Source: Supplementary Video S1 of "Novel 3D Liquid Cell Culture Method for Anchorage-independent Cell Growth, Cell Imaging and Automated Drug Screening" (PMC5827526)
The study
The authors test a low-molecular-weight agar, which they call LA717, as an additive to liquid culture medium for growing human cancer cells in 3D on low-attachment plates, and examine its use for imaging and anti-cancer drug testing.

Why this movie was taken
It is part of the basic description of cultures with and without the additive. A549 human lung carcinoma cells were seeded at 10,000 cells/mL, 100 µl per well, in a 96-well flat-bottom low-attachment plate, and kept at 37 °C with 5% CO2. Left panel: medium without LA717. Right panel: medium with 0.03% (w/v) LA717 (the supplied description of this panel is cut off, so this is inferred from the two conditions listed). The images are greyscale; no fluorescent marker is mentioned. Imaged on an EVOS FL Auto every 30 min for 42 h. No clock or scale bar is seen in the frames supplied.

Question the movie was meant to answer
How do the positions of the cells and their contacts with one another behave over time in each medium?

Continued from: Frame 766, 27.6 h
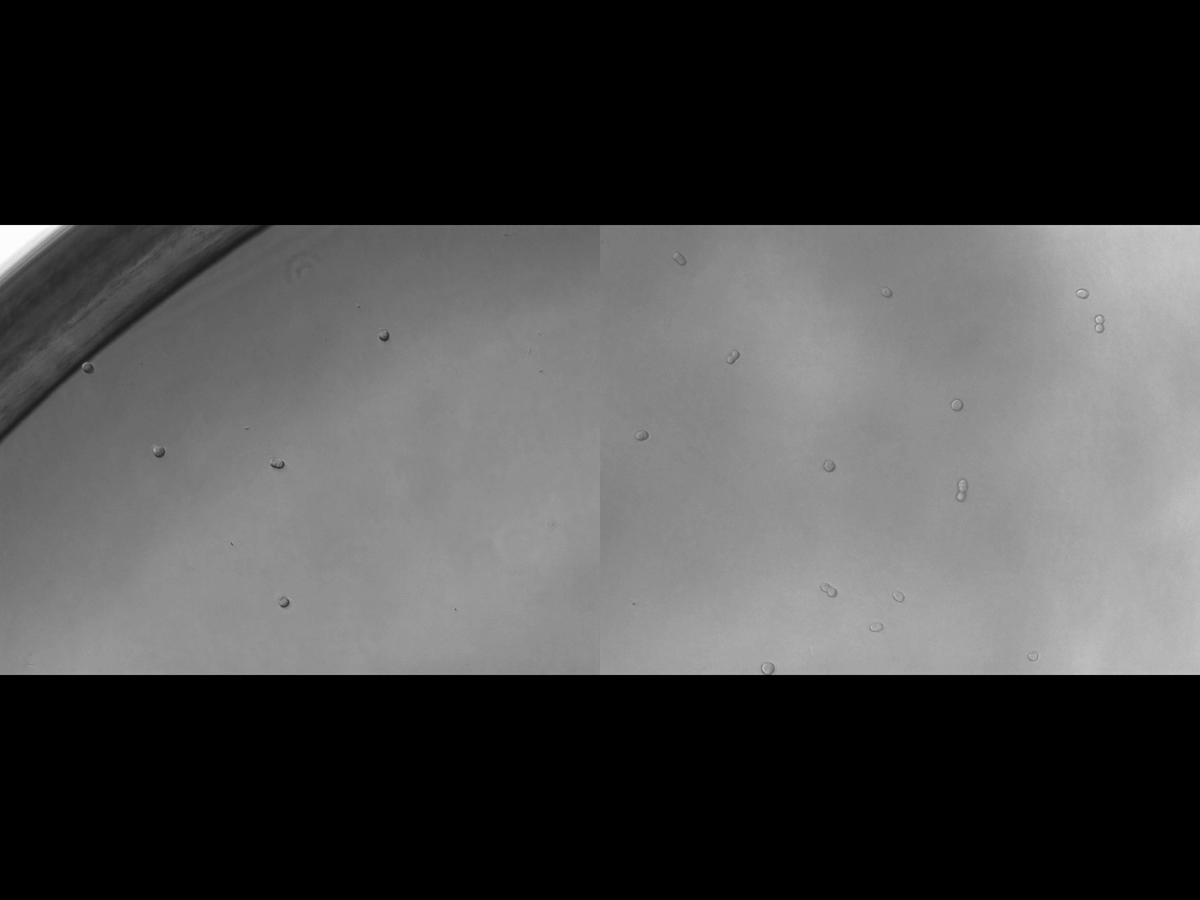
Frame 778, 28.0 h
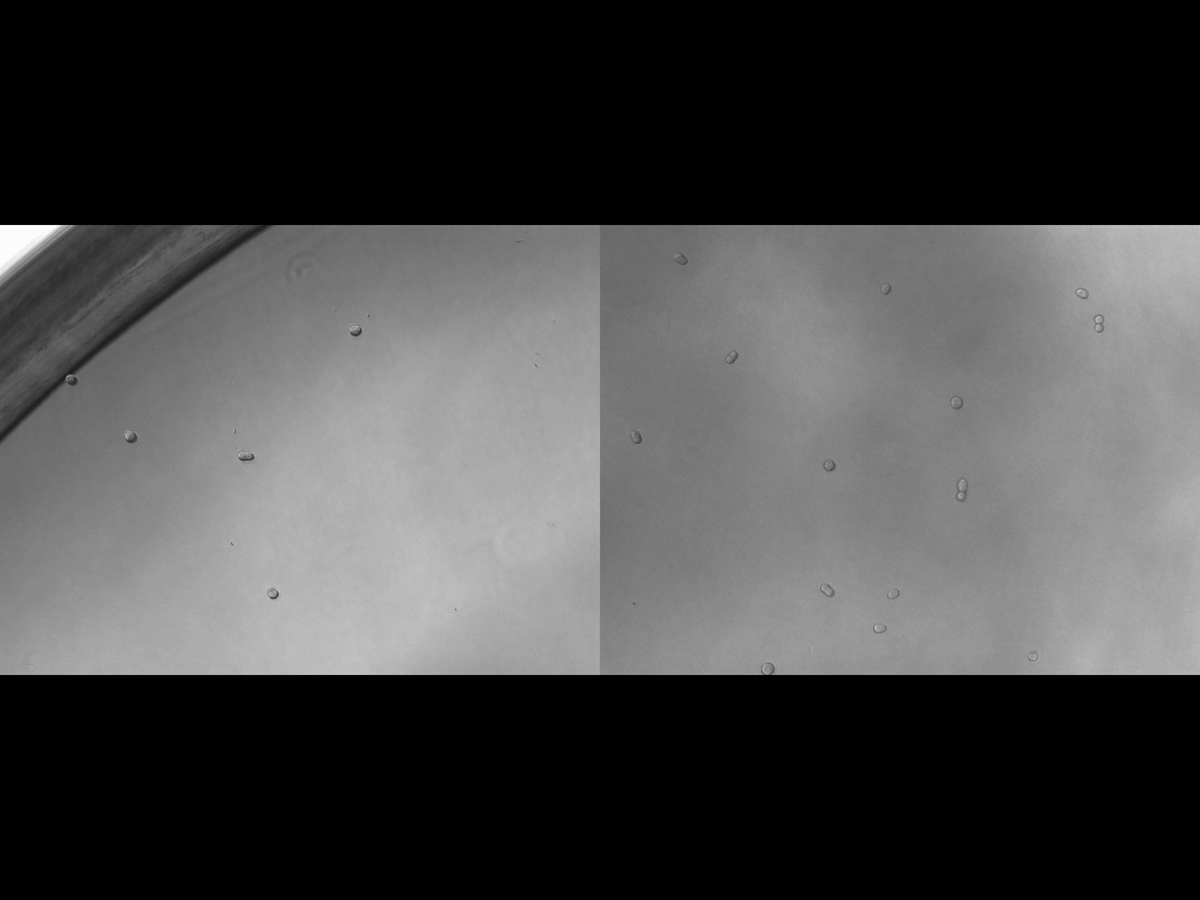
In plain medium, the unanchored A549 cells nearest the wall still travel together, probably in a shared current. The pair and the two nearer single cells each move about three diameters wallward, against about one for the cell farthest out, while two stuck specks stay still. The similar pace of single cells and pair again suggests that local flow matters more than body size. The pair turns side-on, lengthening into two lobes with a shallow notch; its cells remain adherent, but its smooth oval outline depended partly on viewing angle. The single cell on the wall slides about two diameters along it without meeting another.

With LA717, cells keep their positions to within about half a diameter but still rotate. One elongated body near the edge of the field swings through much of a quarter turn, and another pair looks more compact, probably by tilting. The network thus still restrains translation more than rotation, and no new division or encounter is clear.

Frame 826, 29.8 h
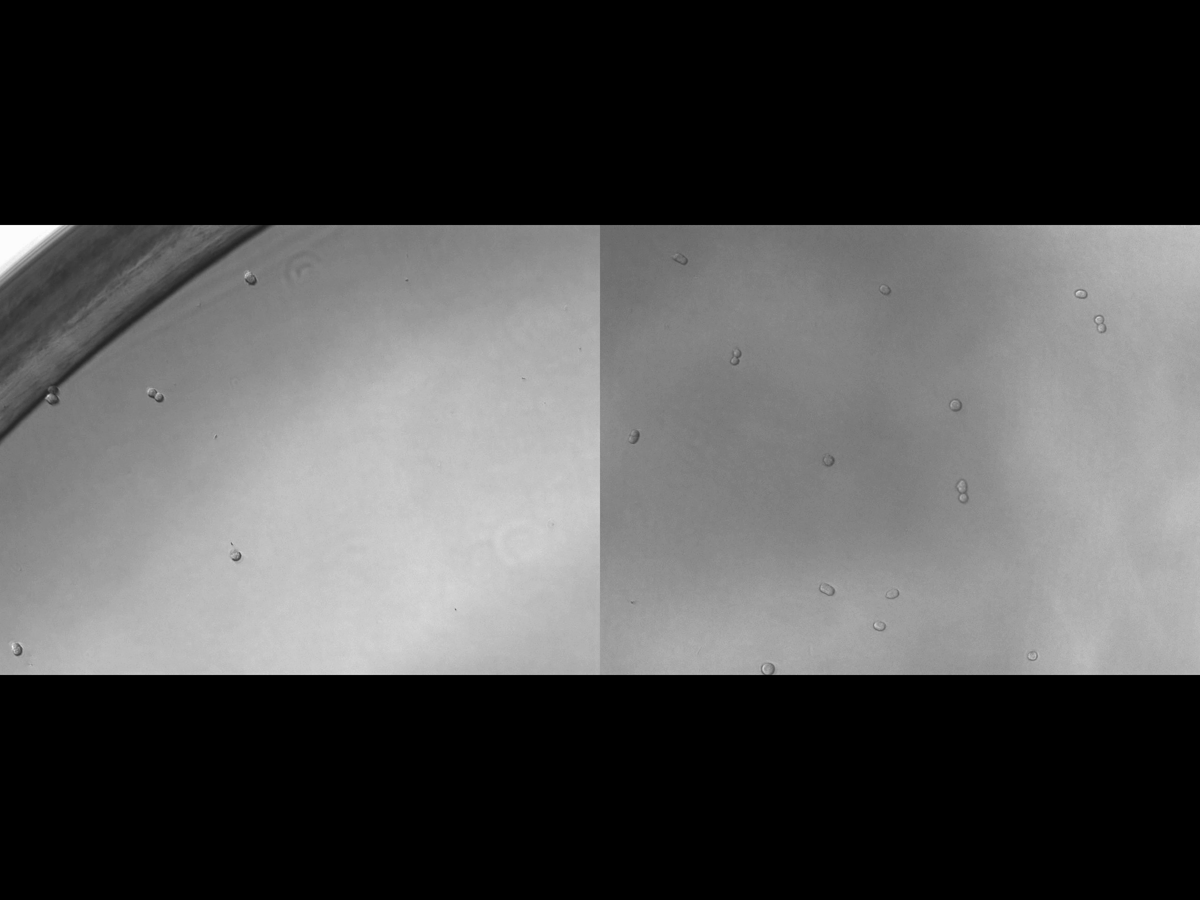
In plain medium, transport creates a new contact between unrelated A549 cells. A single cell is carried to the wall and lies beside the one sliding along it by 28.9 h; by 29.5 h the two have swung into a tight pair at the edge and remain so, though half an hour of contact proves little about adhesion. The open-well pair and another single cell travel about twelve or thirteen diameters wallward, against about six for the cell farther out, so bodies still speed up toward the wall.

The drifting pair stays joined but now appears as two rounded beads with a narrow junction. The broad, mature contact I inferred at 24.4 h was therefore either partly a viewing effect or not permanent.

With LA717, cells shift about half a diameter or less. One already seamed pair turns and shows a deeper notch, probably sisters tilting or rounding up rather than a new division, while a nearby oval body swings about a quarter turn. No separate families meet.

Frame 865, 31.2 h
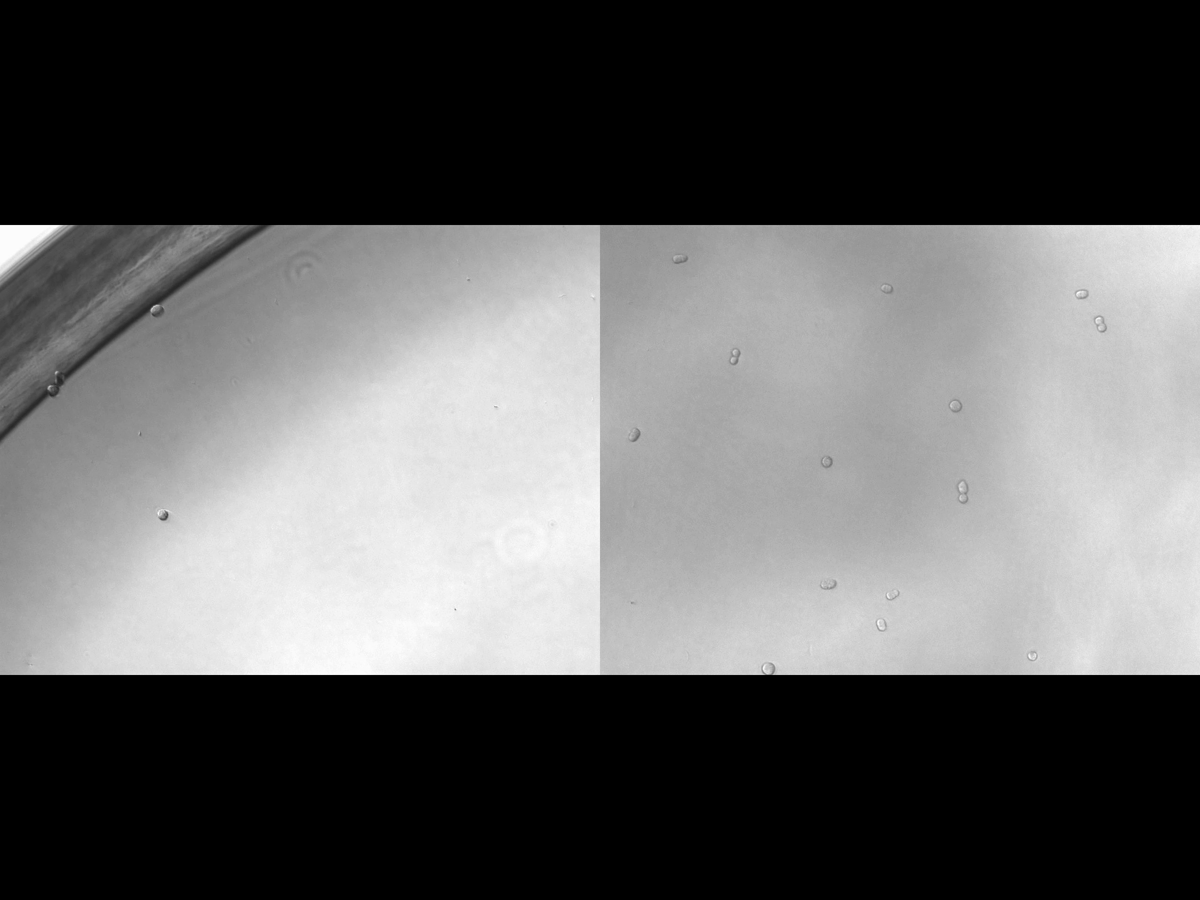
In plain medium, the current again turns separate A549 families into a larger wall group. The drifting pair travels between three and four diameters by 30.2 h, comes up beside the two cells that had met at the wall, and touches them by 30.7 h, when it again looks like one short oval. The wall pair barely moves, so it acts as a catch point. By 31.2 h the newcomers have probably swung to lie along the edge, still in contact; some cells are probably hidden there, so four cannot be counted and adhesion is unproven.

Another small body docks higher up by 30.2 h and slides toward them. The outermost cell covers between five and six diameters, faster than before now that it is nearer the wall. A speck far smaller than a cell also drifts between four and five diameters, partly wallward, which crawling or rolling could not explain and which supports flow.

With LA717, cells stay within about half a diameter while several oval bodies rotate; no new division or encounter is clear.

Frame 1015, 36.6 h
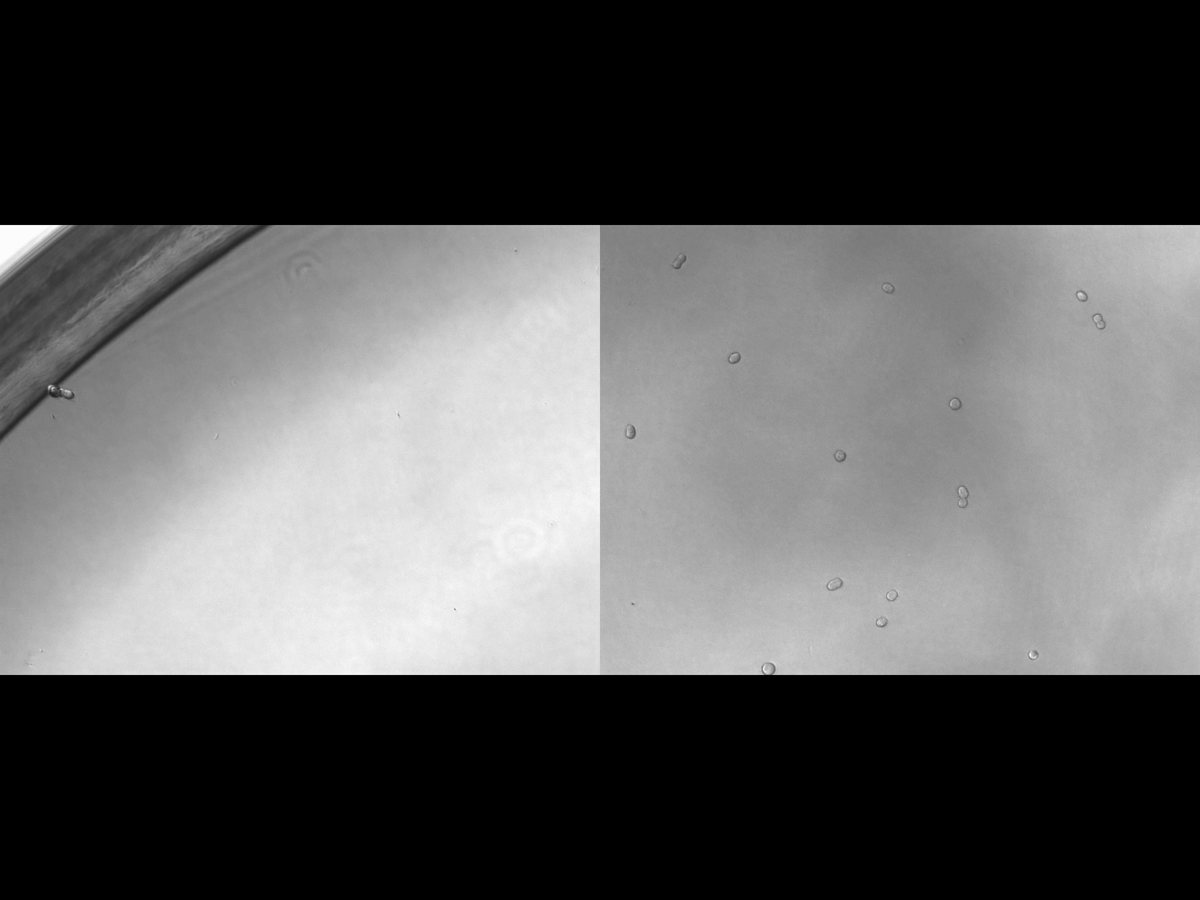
In plain medium, the wall group keeps catching unanchored A549 cells while barely moving along the wall itself. The small body above it slides down the edge, is still separate, though close, at 33.0 h, and touches it by 33.4 h, while the pair caught earlier swings back into view. The group then gathers into a clump before swinging out by 36.6 h into a short arm projecting into the well, so its contacts still hinge and it has not compacted. Its fixed place suggests that some cells are stuck to, or wedged at, the wall. The last open-well cell travels about 14 diameters to the wall region farther along and leaves view after 33.9 h. The current has now cleared this open area of cells.

With LA717, most cells stay within about a diameter. One single cell drifts about 2.5 diameters by 34.8 h, then roughly halfway back, perhaps through local flow or network recoil. One sister pair, beaded since 9.5 h, shortens into a smooth, nearly round body by about 35 h and stays so, probably by widening its contact, although a lasting end-on tilt would look alike. Another early pair does the opposite, lengthening back into beads from about 32 h, so the change is not one-way. No new division or encounter is clear.

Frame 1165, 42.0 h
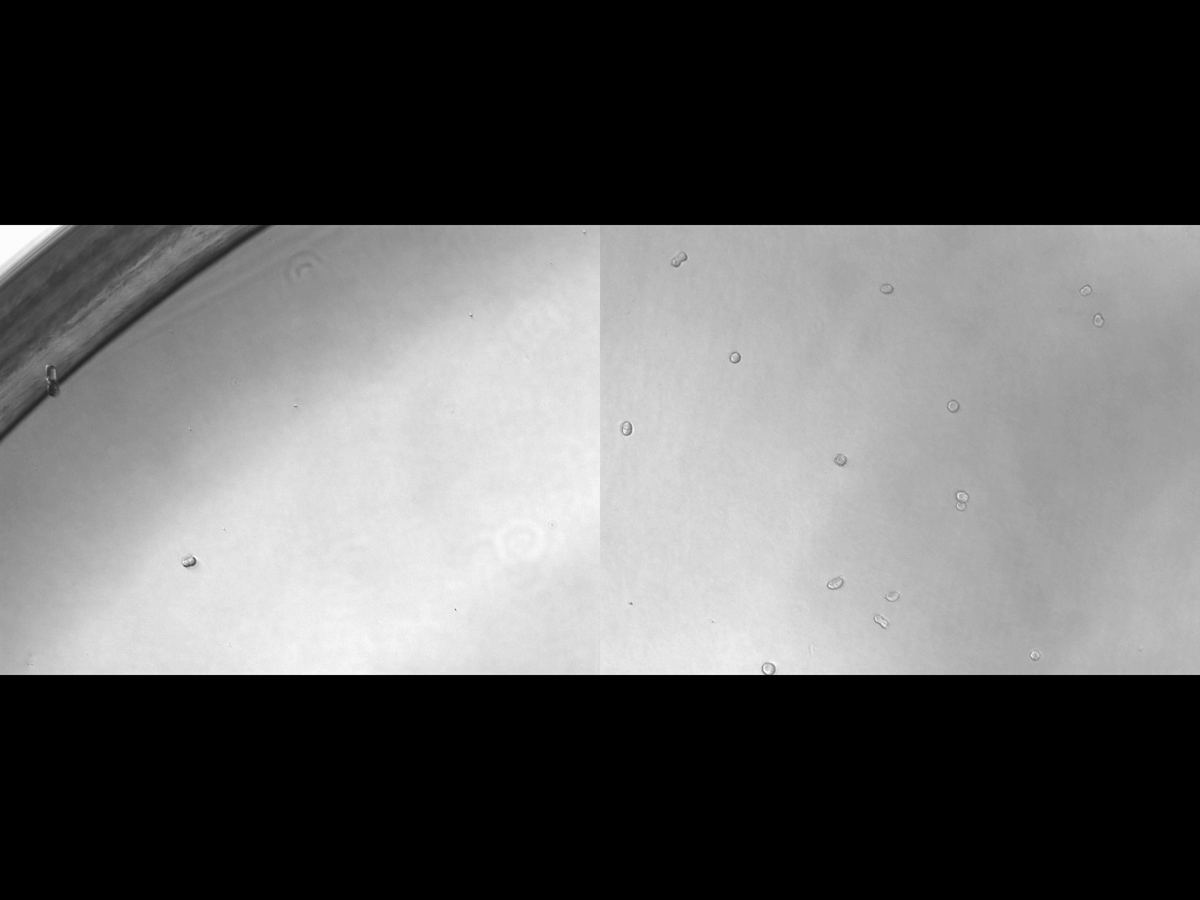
In plain medium, the wall group holds together at one spot, while its A549 contacts keep hinging. It folds into a compact clump by 37.5 h, opens into a beaded row of about four or five cells projecting into the well by 41.1 h, then lies along the edge by 42.0 h. Surviving these swings makes real adhesion likely, probably with one end stuck or wedged, yet it has not compacted. A new oval body, perhaps a pair, enters after 37.5 h and travels about 16 diameters wallward, faster after 40.2 h as it nears the wall, so the clearing I reported was only temporary.

With LA717, cells stay within about a diameter while the last clearly beaded sister pair closes its notch. After some 26 h as two touching beads it becomes one smooth oval between 37.5 and 38.8 h and keeps that shape, probably by widening its contact. Another body, a pair since about 24 h, looks round and then two-lobed again as it turns, so no division is needed to explain it. In the trio, the cell that met the sisters is still set off by a notch. No families meet. Over 42 h, plain medium lets transport build contacts at the wall; LA717 largely preserves positions, leaving division the main source of contact.

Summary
A549 cells normally grip a surface. On this low-attachment plate they stay round, and passive transport and cell-cell adhesion decide who touches whom. In plain medium, a current probably carries cells across the well to the wall, where groups slide and merge: about 20 cells by 1.4 h, roughly 30 by 3.7 h, and another mass of at least 30 by 20.8 h. Cells quicken on the way, from about 3 diameters per hour when 24 to 30 diameters from the wall to about 7 within the last six. Contacts, probably cadherin-based, survive transport but hinge. Early masses are heaps of distinct round cells; from about 16 h the wall groups contain smooth, elongated bodies, so contacts broaden locally while the masses still fold and reopen. Most masses leave view. A wall group that stays in place from about 31 h still swings at 42.0 h.

With LA717, most cells shift about two to six diameters by 7.3 h, and two cells about 8 and 12; after 10 h nearly all hold position to within a diameter or two. A weak network probably restrains them while permitting rotation and cytokinesis. Ten of about fifteen cells divide, between 0.5 and 24.0 h, and daughters stay joined. One family meets a neighbour, forming a trio at 9.5 h.

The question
The movie answers this partly. Without additive, cells travel, collide and gather at the wall: compare 0.0 with 7.3 h, the mass at 23.5 h, and the turnover of cells by 27.6 and 42.0 h. With LA717, largely the same arrangement is recognisable from 7.3 to 42.0 h, and new lasting contacts join sisters; the 9.5 h trio is the clear exception.

The difference in position is clear for these two fields. Attributing it to LA717 is less secure: there is one field each, only the plain-medium field includes a wall, and the right-hand condition is inferred. Flow is not the only possible driver: speed rises toward the wall and a clump outpaced smaller bodies at equal distance, so a sloping floor may help. In other work, A549 cells on a non-adhesive coating also clustered actively through actin-rich protrusions (PMC8074759), which this magnification may not show. Cells leaving view prevent comparison of growth or final aggregate size.

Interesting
First, each dividing LA717 family divides clearly once. No clear division follows 24.0 h, even in the family that divided by 1.0 h, and five cells never divide. Cells already committed to the cycle may divide once, then slow without anchorage, as happens in some carcinoma cells (PMC9122823). Confidence is low to moderate, because overlapping daughters hide divisions. Nuclear and FUCCI reporters with z-stacks, compared with attached cultures, would test this.

Second, contacts mature with ancestry and time. In the LA717 trio the sisters share one smooth oval by about 10.8 h, while the neighbour they met stays behind a notch to 42.0 h. Other sister pairs smooth within hours, one only after 26 h, and one becomes beaded again. Plain-medium wall groups also gain smooth bodies, so the additive is not required. Sisters may inherit a contact that strangers must build. Confidence is moderate for the shape change, low for the cause, since tilt alters outlines. E-cadherin and actin imaging, with lineage labels and calcium removal or blocking antibody, would test it.

Third, LA717 pairs rotate while their centres barely move. Cells may sit in fluid pockets within the network, turned by residual flow or their own cortical activity. Confidence is high for rotation, low for cause. Tracer beads, fixed pairs and myosin inhibition would separate these.

